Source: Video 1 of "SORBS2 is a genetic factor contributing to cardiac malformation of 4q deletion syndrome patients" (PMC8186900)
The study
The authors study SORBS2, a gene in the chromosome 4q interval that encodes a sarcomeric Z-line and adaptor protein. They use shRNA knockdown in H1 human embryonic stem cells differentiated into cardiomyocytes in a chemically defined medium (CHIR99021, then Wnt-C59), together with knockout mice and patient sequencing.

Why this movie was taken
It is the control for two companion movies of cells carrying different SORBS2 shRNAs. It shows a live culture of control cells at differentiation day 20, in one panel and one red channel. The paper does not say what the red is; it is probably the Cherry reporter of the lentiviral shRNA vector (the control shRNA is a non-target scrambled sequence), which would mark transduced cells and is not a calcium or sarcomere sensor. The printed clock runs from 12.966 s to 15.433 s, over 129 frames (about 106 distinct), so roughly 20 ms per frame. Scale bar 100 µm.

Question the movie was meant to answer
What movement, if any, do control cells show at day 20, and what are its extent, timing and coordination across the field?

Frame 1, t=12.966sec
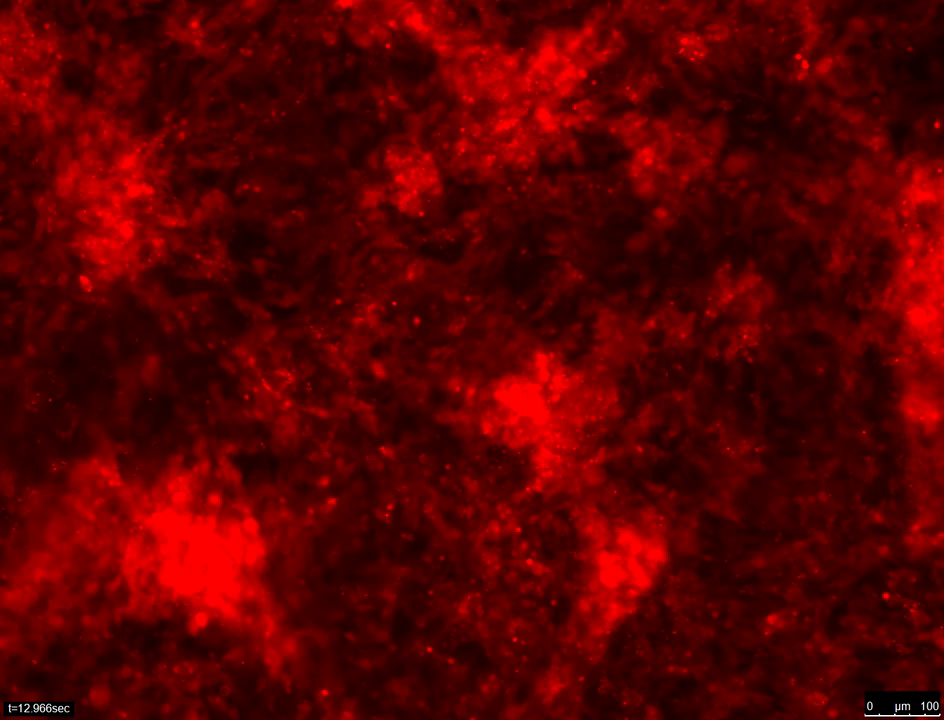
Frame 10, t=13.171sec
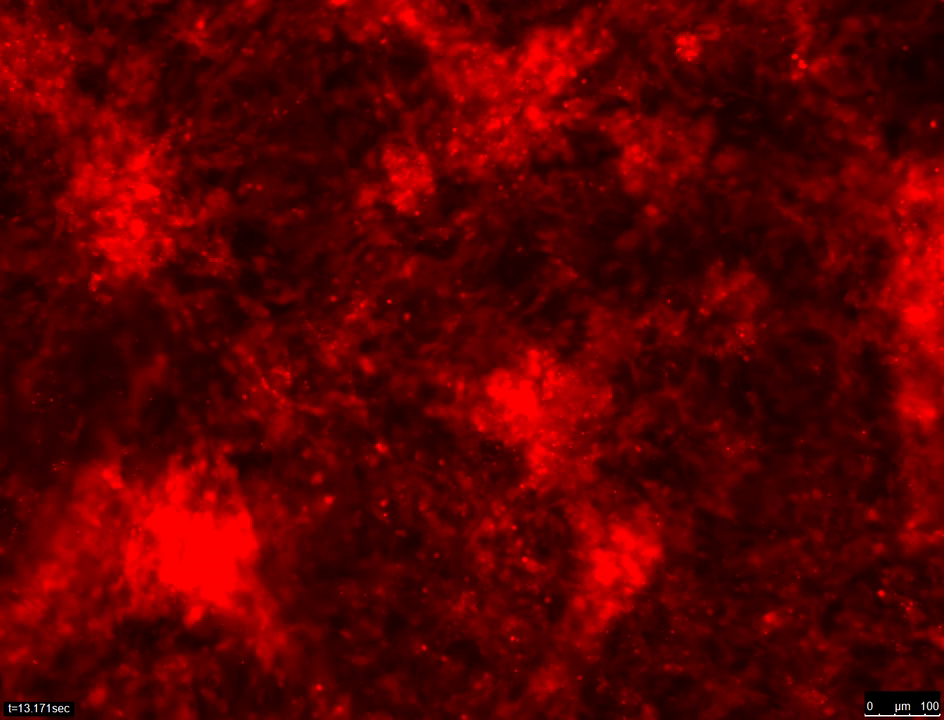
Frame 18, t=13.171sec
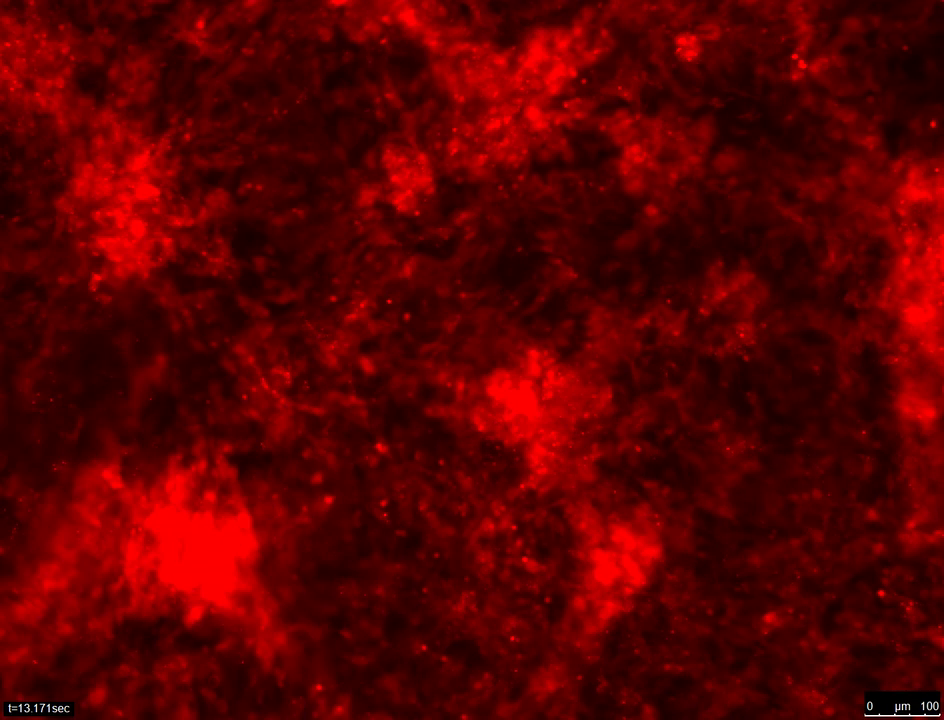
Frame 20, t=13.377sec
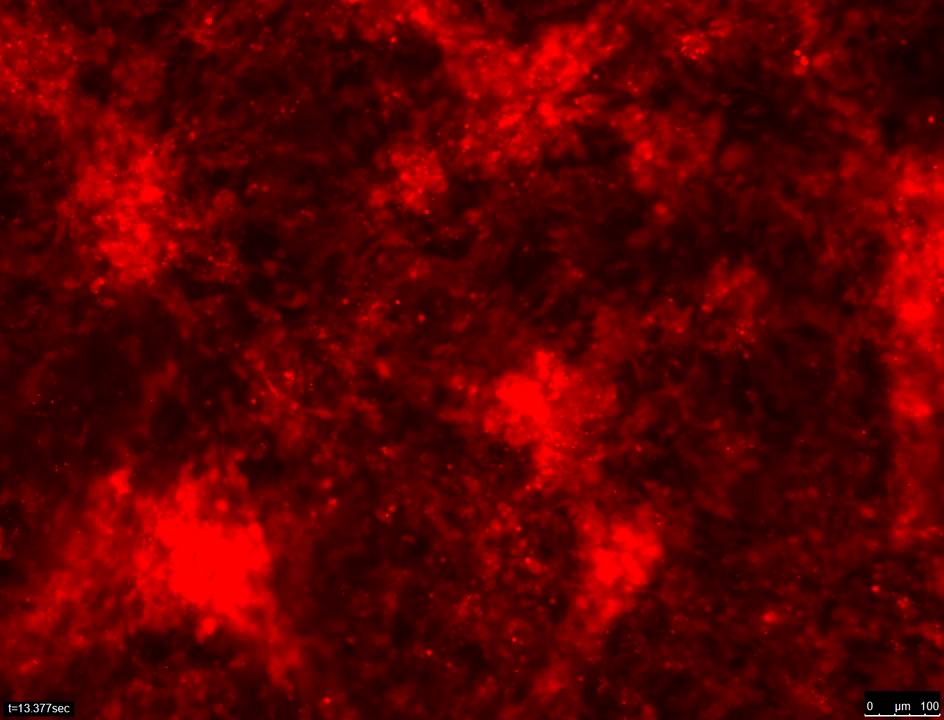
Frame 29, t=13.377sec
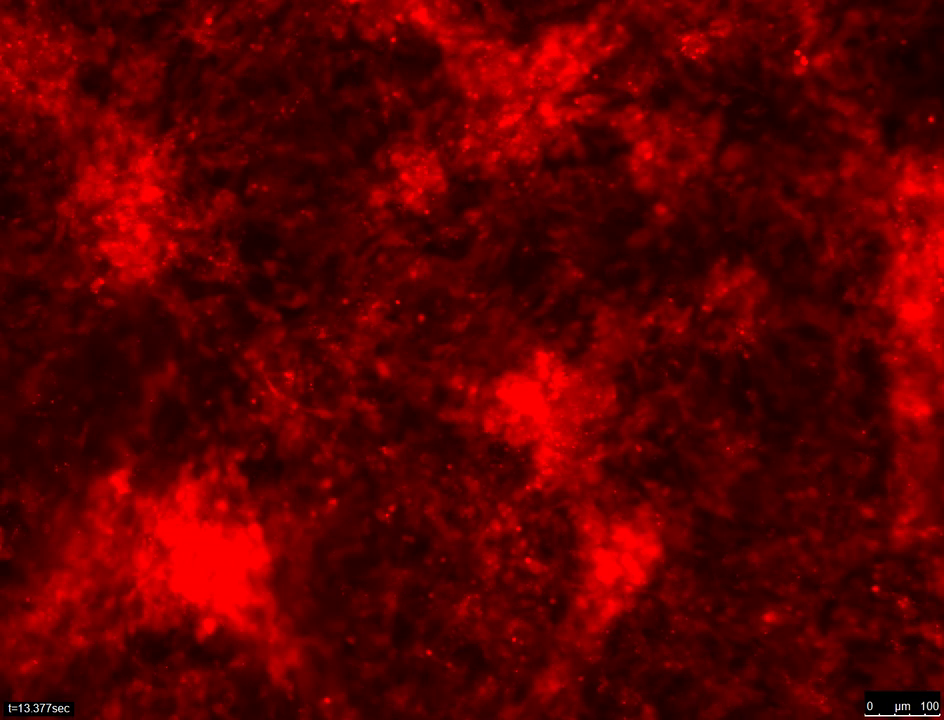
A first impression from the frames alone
Shortening crosses about 1 mm in roughly 0.2–0.3 s, which seems too slow for ordinary electrical spread. Seen: tissue around the upper-left cluster shortens alone at 13.994 s. The left and upper middle shorten at 13.171 and 15.022 s, and the centre and right at 13.377, 14.199 and 15.226 s. Scaled by the printed bar, the left cluster and right edge lie roughly 1 mm apart, so the mechanical front moves at about half a centimetre per second. Known: sheets of stem-cell-derived cardiomyocytes usually conduct at several centimetres per second or faster, which would cross this field within a few tens of milliseconds. Inference: either conduction is unusually slow (sparse gap junctions, non-myocyte gaps, a winding path), or excitation is nearly simultaneous and the stronger left shortens first while stretching the right. The order repeats in all three beats, so it is a property of this tissue. It matters for the companion knockdown movies, because a change in coordination could come from coupling or from force balance.

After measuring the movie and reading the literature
A slow contraction wave crosses the control sheet
In the one control sheet filmed, all three recorded beats shorten first at the upper left and later at the right, a contraction front moving at about 4–5 mm per second; whether the electrical signal is equally slow was not tested.

In three of three beats of one control field, the heart-cell sheet shortens first at the upper left and later at the right. No voltage, calcium or pacing data exist for it, so slow electrical spread is inferred, not seen.

The movie is coarser than it looks: 129 frames hold 13 distinct pictures about 206 ms apart. I measured local area change, because displacement misleads: the right is pulled as soon as the left contracts. In one beat, without any reordering, the upper left has shortened 7.5% at 13.994 s while the lower right edge is still unchanged at 14.199 s, so this edge lags by at least 205 ms over about 1.1 mm. The other two beats show only that left precedes right.

The beat lasts about 0.945 s, so successive beats are sampled at interleaved phases. If beats are alike, reordering gives a front at 0.40 cm/s from 668 of 840 sites (R2 0.92) or 0.50 cm/s by a joint fit. The right is stretched about 1% before shortening. Relaxation is less orderly (R2 0.33–0.37).

The main rival is near-simultaneous excitation with a strong left and slower right. My simulation shows it can imitate the slope. Against it, upper and lower left reach similar peak strain, yet the lower lags by about 100 ms; its later relaxation shows in three of three beats, its later onset in the one beat sampled early enough. Local delays also fit better than common onset with local durations (BIC 1021 against 1698). That comparison has limits: in simulations delay won in 4 of 4 slow waves and lost in 6 of 6 slower-right sheets, but also won narrowly in 4 of 4 fast or simultaneous ones, with near-zero slopes. A freer rise-and-fall model had lower error but worse BIC. I put real delayed activation at about 0.7.

Why it is slow is untested. Similar human sheets conduct at about 3.5 cm/s at day 18 (PMC5339708). The source's resting potential near -36 mV in single D30 control cells would favour slow calcium-driven conduction; gaps, weak coupling or uneven contraction delay (PMC7511828) are equally open.

The source paper reports only weaker beating after knockdown. The nearest known paper, PMC5583397, already shows contractile waves in young iPSC cultures by the same measure; what is left is this D20 case, its speed and the stretch ahead of the front. The two knockdown movies move too little for a speed. A new case of a known kind.

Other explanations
1) Near-simultaneous excitation, stronger left stretching the right, right-hand twitches slower. For: the right is stretched first; a simulation with the right twitch 1.3x slower gives a half-rise slope of 351 ms/mm, R2 0.90, so the isochrones cannot exclude it; weakly ordered relaxation. Against: the upper/lower left lag and the poor common-onset fit. Probability ~0.17. 2) Fast conduction with local differences in excitation-contraction delay. For: untested here; PMC7511828 found contraction order need not match electrical order. Against: smooth gradient, R2 0.92. ~0.10. 3) Artefact. Repeated frames are real and remove the apparent 20 ms resolution, but order is visible within each beat without reordering; focus and noise are controlled. ~0.01. 4) Purely passive pull: a quasi-static sheet transmits pull at once and cannot make the right shorten ~4% later. ~0.02.

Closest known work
Nearest: PMC5583397 (passages opened): the same optical-flow convergence measure resolves contractile waves in DIV 10 iPSC cardiomyocytes at 10 frames/s, synchronous a day later, and separates active from passive tissue. New here: hESC control sheet at D20, a speed, and ~1% stretch ahead of the front. PMC5339708 (opened): hESC-CM monolayers, electrical ~35 mm/s at day 18, 120 mm/s at day 28; 7–9 times faster, but electrical and another culture. PMC7511828 (opened): iPSC sheets, field potential plus motion, 0.19–0.23 m/s paced; contraction order need not follow excitation (rival 2). PMC9299844 (opened): strong cells stretch weak ones on rigid plastic although action potentials match (rival 1). PMC4585316 (opened): mouse stem-cell-myocyte strands 5.5 cm/s. PMC7765075 (opened): hESC-CM network conduction times, a different preparation.

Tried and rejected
Reading lags from 129 frames (13 are distinct). Displacement order alone (the right is pulled at once). Template tracking (18 px limit clipped the left edge; replaced by dense registration). Isochrone slope as proof: with no substrate anchoring, simulated fast or simultaneous sheets (1 cm/s to infinite) also gave 65–234 ms/mm with R2 0.31–0.88, and a slower right gave 351–377. Fit error alone as proof: delay narrowly won in 4 of 4 fast or simultaneous simulations too. A speed from the knockdown movies: too little motion. A search on sodium inactivation returned nothing useful.

